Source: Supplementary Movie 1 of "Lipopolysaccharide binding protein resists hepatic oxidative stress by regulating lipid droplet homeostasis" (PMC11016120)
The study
The authors use mice lacking or overexpressing LBP, primary hepatocytes and the human liver cancer line HepG2 to study how LBP relates to lipid droplets, the organelles that store neutral fat, and to oxidative stress.

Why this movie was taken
It is part of a set of experiments on the physical behaviour of LBP in living cells, alongside photobleaching tests and a chemical that disrupts hydrophobic interactions. HepG2 cells were transfected with LBP-GFP for 24 h, then given 1 µM Bodipy 558/568 C12, a fluorescent fatty acid analogue, for 16 h before live fluorescence imaging. Green is LBP-GFP; orange (red in the frames) is Bodipy C12, marking lipid droplets; overlap of the two looks yellow. No stress treatment is mentioned for this movie. Single panel, 13 frames, 512 by 512 pixels. Frame interval, total duration and scale are not given, and no clock or scale bar is visible in the first and last frames.

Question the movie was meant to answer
How do the LBP-GFP and Bodipy C12 signals behave over time in living cells, and how are they placed relative to each other?

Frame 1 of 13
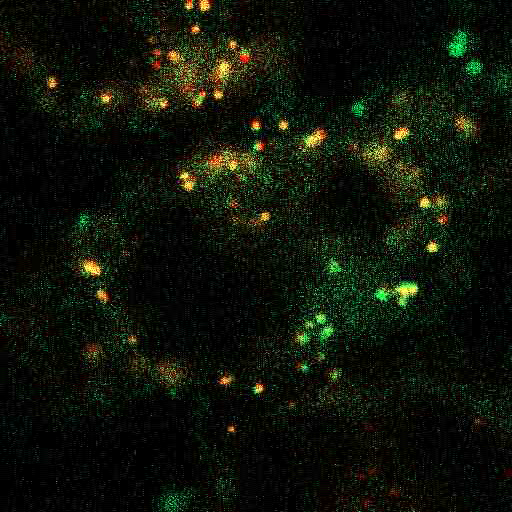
These HepG2 cells are storing fat in lipid droplets, cores of neutral lipid enclosed by a single phospholipid layer, and much of their LBP-GFP sits at the same places. Hepatocytes normally make LBP as a secreted acute-phase protein that passes through the ER and Golgi and binds lipopolysaccharide in blood. It belongs to a lipid-binding family with hydrophobic pockets, so an attraction to droplets is chemically plausible. After 16 h, the cells have probably esterified much of the Bodipy C12 into stored lipid, although some may remain in membranes. The movie asks whether LBP stays with this lipid as droplets move, meet or exchange material.

At the start, many compact puncta carry both markers and lie in cytoplasm curving around large signal-poor areas, probably nuclei. The association is not uniform: one cytoplasmic region holds a cluster of puncta dominated by LBP, and a few puncta elsewhere carry mainly Bodipy. The LBP-rich bodies could be secretory compartments, protein assemblies or droplets poor in the fatty acid. These unequal ratios argue against bleed-through explaining all the overlap. Some puncta show the two signals side by side, which could mean touching organelles or droplet movement between channel scans. Fainter LBP haze probably includes protein in the ER.

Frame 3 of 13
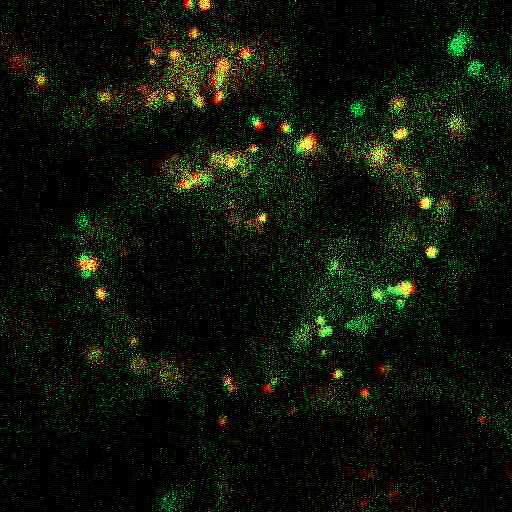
Most dual-labelled droplets keep both LBP and Bodipy C12 while they jostle in place, so the association lasts beyond a single snapshot. In the upper neighbouring cell, one punctum shifts outward with both signals, as expected if LBP rides on the droplet or on something tethered to it. Such short, irregular movements probably combine cytoplasmic jiggling with occasional motor transport.

Beside the large nucleus-like area, one initially overlapping body separates into LBP and Bodipy parts, then rearranges with LBP on its flanks. Because the offset differs between puncta and changes within this one, a fixed channel misalignment cannot explain it; movement between channel scans or jostling of touching bodies could.

In the LBP-rich region, the small puncta thin out and a diffuse LBP patch appears nearby, while Bodipy-rich puncta appear along the cell's lower margin. Movement through the focal plane could explain both, so neither shows LBP release or new droplet formation. The large LBP-only bodies barely move and gain no visible Bodipy, which supports a distinct LBP pool.

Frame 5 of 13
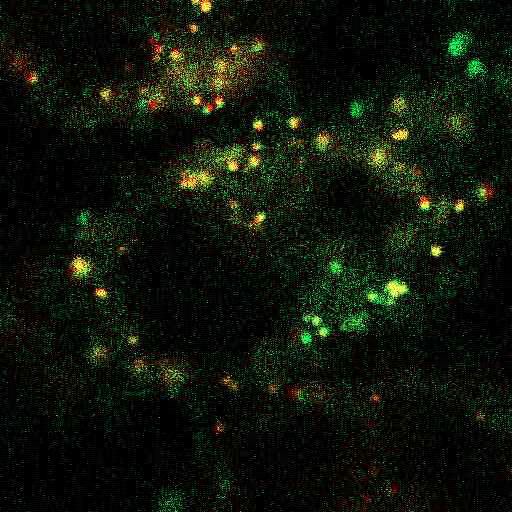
LBP and Bodipy C12 come back together where they had seemed to part, so the earlier separation was reversible and gives no sign of LBP leaving the lipid. The body beside the large nucleus-like area, last seen with LBP on its flanks, regains nearly full overlap, and the split pair along the cell's upper edge does the same. A large droplet nearby reverses which marker leads, then gives way to a blurred dual-labelled spot a short distance away. Reversing offsets are best explained by droplets moving between channel scans, although rotation of touching bodies could look similar.

In the LBP-rich region, an LBP strand with Bodipy at one end compacts into a lumpy dual-labelled cluster. This could be clustering or overlap in depth; fusion is not shown.

Dual-labelled puncta sharpen at one cell margin while the lower Bodipy-rich ones fade, favouring passage through focus. The large LBP-only bodies still stay put and gain no clear Bodipy.

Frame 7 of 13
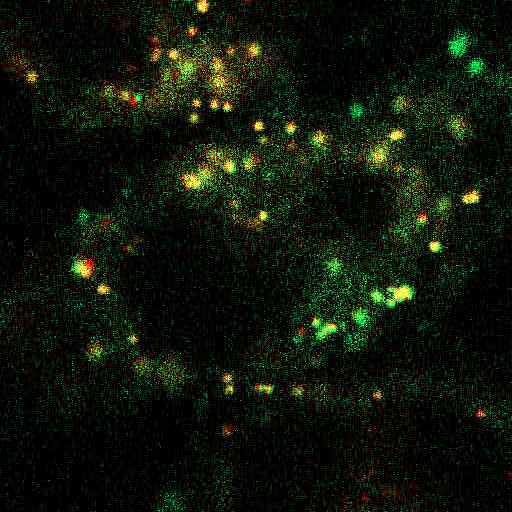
LBP and Bodipy C12 keep travelling together while individual droplets meet and reshuffle. Near the outer edge of the main cell, two dual-labelled puncta give way to one elongated body by the middle of the interval, probably because they have docked. It stays elongated rather than rounding up, so this looks more like contact than fusion.

A droplet just below it briefly splits into Bodipy and LBP halves, then overlaps again one frame later. The body beside the large nucleus-like area parts once more, now along a different direction. Such rapid, reversible offsets still fit movement between channel scans, with rotation of touching bodies as the alternative.

In the LBP-rich region, the dual-labelled cluster persists, and small Bodipy spots adjoin nearby LBP puncta, so this area is not cut off from fatty acid-containing structures. A looped LBP structure compacts into a rounder body, perhaps by tilting. The separate LBP-only bodies remain nearly immobile and Bodipy-poor, consistent with a distinct, possibly tethered pool.

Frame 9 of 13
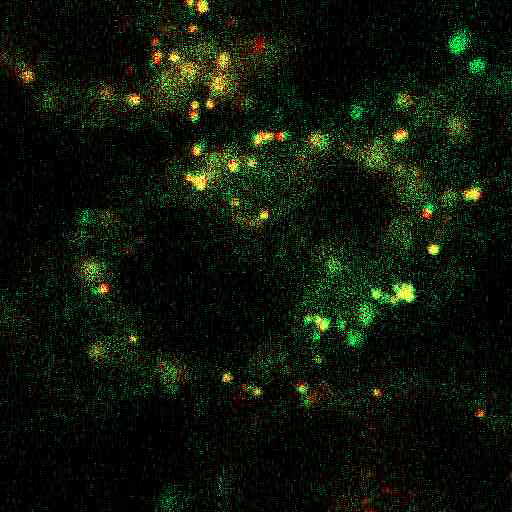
Fast-moving droplets now give the clearest evidence that LBP and Bodipy C12 share the same carriers. In the upper neighbouring cell, a split pair reverses its order and then overlaps. Along the main cell's upper edge, a dual-labelled punctum gives way to LBP and Bodipy spots a full droplet width apart, then to a short row of mostly dual-labelled bodies. Such brief, complete separations fit whole droplets moving between channel scans better than protein leaving and rebinding, though individual identities are uncertain here. The row could reflect docking or motor transport along a shared track; no fusion is shown.

Beside the large nucleus-like area, the bright split body becomes a dim haze in both markers, most simply explained by leaving focus. One spot in the upper cell becomes Bodipy-dominant, but a single frame cannot establish LBP loss.

In the LBP-rich region, clusters shuffle locally and keep some Bodipy, while the separate LBP-only bodies remain nearly fixed.

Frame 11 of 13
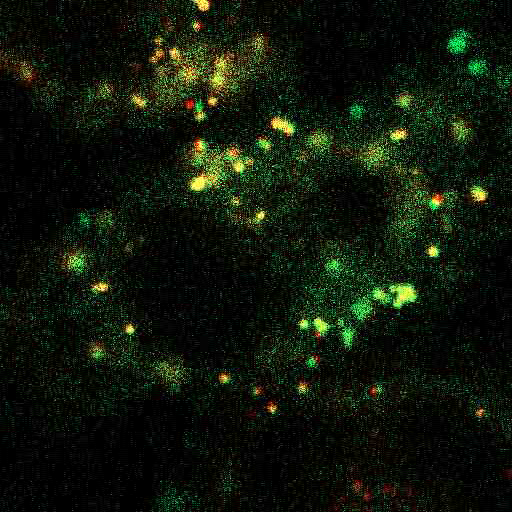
LBP and Bodipy C12 rejoin in most of the bodies that can be followed, although two are caught apart again at the end of this interval. The upper-cell spot that had turned Bodipy-dominant shows both markers one frame later, then blurs, weakening the case for LBP loss there. Just below the main cell's lower margin, fully separate LBP and Bodipy spots give way to one dual-labelled punctum. Near the main cell's outer edge, a split body overlaps, then separates with its order reversed. At the upper cell's lower edge, two adjacent dual-labelled puncta end with one still overlapping beside fully separate Bodipy and LBP spots. Such local differences fit one droplet moving between channel scans while its neighbour rests.

The row along the main cell's upper edge proves transient: it resolves into a bright, elongated dual-labelled body and a smaller, separate one. The droplets probably regrouped rather than fused. A lumpy cluster nearby becomes a smooth oval, which could be tight packing, tilting or coalescence.

The LBP-rich clusters rearrange locally and keep some Bodipy, while the distant LBP-only bodies stay put, still a separate pool.

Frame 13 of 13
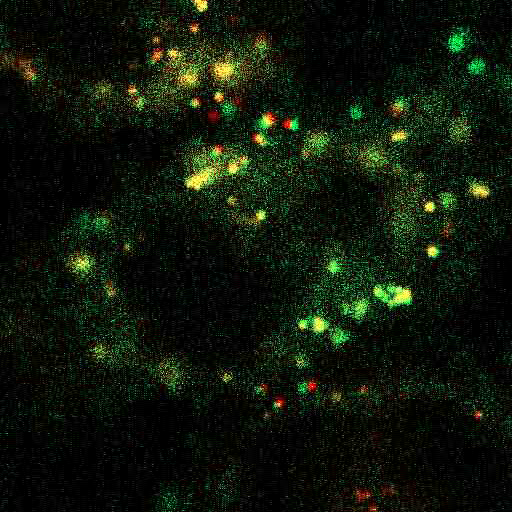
LBP and Bodipy C12 end the movie still sharing most droplets, with no loss of either marker that can be shown to last. Along the main cell's upper edge, the elongated body gives way to two dual-labelled droplets, so the earlier contact was probably docking. By the last frame these neighbours show opposite marker order, as expected if they move in opposite directions between channel scans. The split droplet at the outer edge overlaps again and stays overlapped, while a dual-labelled punctum along the lower margin separates. At the upper cell's lower edge, a blurred dual-labelled punctum gives way to a dim Bodipy disc and a diffuse LBP patch about two droplet widths apart; with no later frame, rejoining there is untested.

The smooth oval stretches into a lumpy, elongated body, which favours packed droplets over coalescence. Since frame 1, LBP signal in the Bodipy-rich upper cell has risen by about a quarter while Bodipy held steady. The distant LBP-only bodies did not brighten, so this is not general brightening; LBP gathering on droplets or a change in the dye's own emission could explain it.

LBP therefore appears in a lipid-associated and a lipid-poor pool. Mobility does not separate them cleanly: the distant LBP-only bodies stay fixed, but so do several dual-labelled droplets. Co-movement cannot show how LBP is attached or exchanges; the photobleaching and chemical disruption experiments address that.

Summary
These HepG2 cells store fatty acid in lipid droplets, and much of their LBP-GFP occupies the same bodies. No frame interval is given, so times are frame numbers. In frame 1, most compact puncta carry both LBP and Bodipy C12, around signal-poor areas that are probably nuclei. Through frames 3–13, these bodies jostle, shift and pass through focus while usually keeping both markers. Some split into separate LBP and Bodipy spots, then overlap again. One outer-edge droplet, for example, is split in frame 9, overlapped in frame 10, split with reversed order in frame 11 and overlapped in frames 12 and 13. Movement between channel scans is the likeliest cause. Droplets also meet and part: an elongated body along the main cell's upper edge in frame 11 gives way to two by frame 13, favouring docking over fusion. A cluster in the main cell stays LBP-rich with varying Bodipy, while separate LBP-only bodies barely move. LBP therefore appears in a lipid-associated pool and a lipid-poor pool. Mobility does not divide them cleanly, because several dual-labelled droplets also hold their places.

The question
The movie answers the question partly. In every frame, 57–74% of detected Bodipy spots coincide with an LBP spot, against 8% or less when one channel is displaced, so the overlap is specific and persists. Only about half of LBP spots coincide with Bodipy, so it is also incomplete, and LBP-only bodies last from frame 1 to 13. Reversible splitting, clearest in frames 7 to 12, fits shared carriers imaged at slightly different moments. The motion modestly supports this, as if Bodipy were scanned before LBP, though some identities are uncertain and touching organelles remain possible. A wide separation at the upper cell's lower edge in frame 13 cannot be followed. The movie cannot show whether LBP coats droplets, lies inside them or sits on an attached organelle, nor how fast it exchanges or whether hydrophobic interactions hold it. Overexpression and one focal plane limit it further.

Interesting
First, the large LBP-only bodies stay nearly fixed and gain no Bodipy. They could be tethered secretory compartments, lysosomes or overexpression aggregates. Their persistence is clear, their identity unknown. ER, Golgi and lysosome markers, photobleaching and endogenously tagged LBP would test this.

Second, LBP signal rises by about a quarter in the Bodipy-rich upper cell between frames 1 and 13 while Bodipy stays level, and the LBP-only bodies do not brighten. In the main cell's LBP-rich region both markers rise together, so their ratio does not change. LBP might be gathering on lipid-rich structures, but a light-induced change in the dye's emission could mimic this. I am confident of the rise, not its cause. Bodipy-loaded cells without LBP-GFP, imaged the same way, would test it.

Third, faint Bodipy-dominant puncta persist below the main cell, near the lower edge of the field, with little LBP. They may belong to a cell expressing little LBP-GFP, or be droplets that do not recruit it. I am moderately sure of the pattern, not the cause. A membrane marker, an independent droplet marker and endogenous LBP staining would distinguish these.

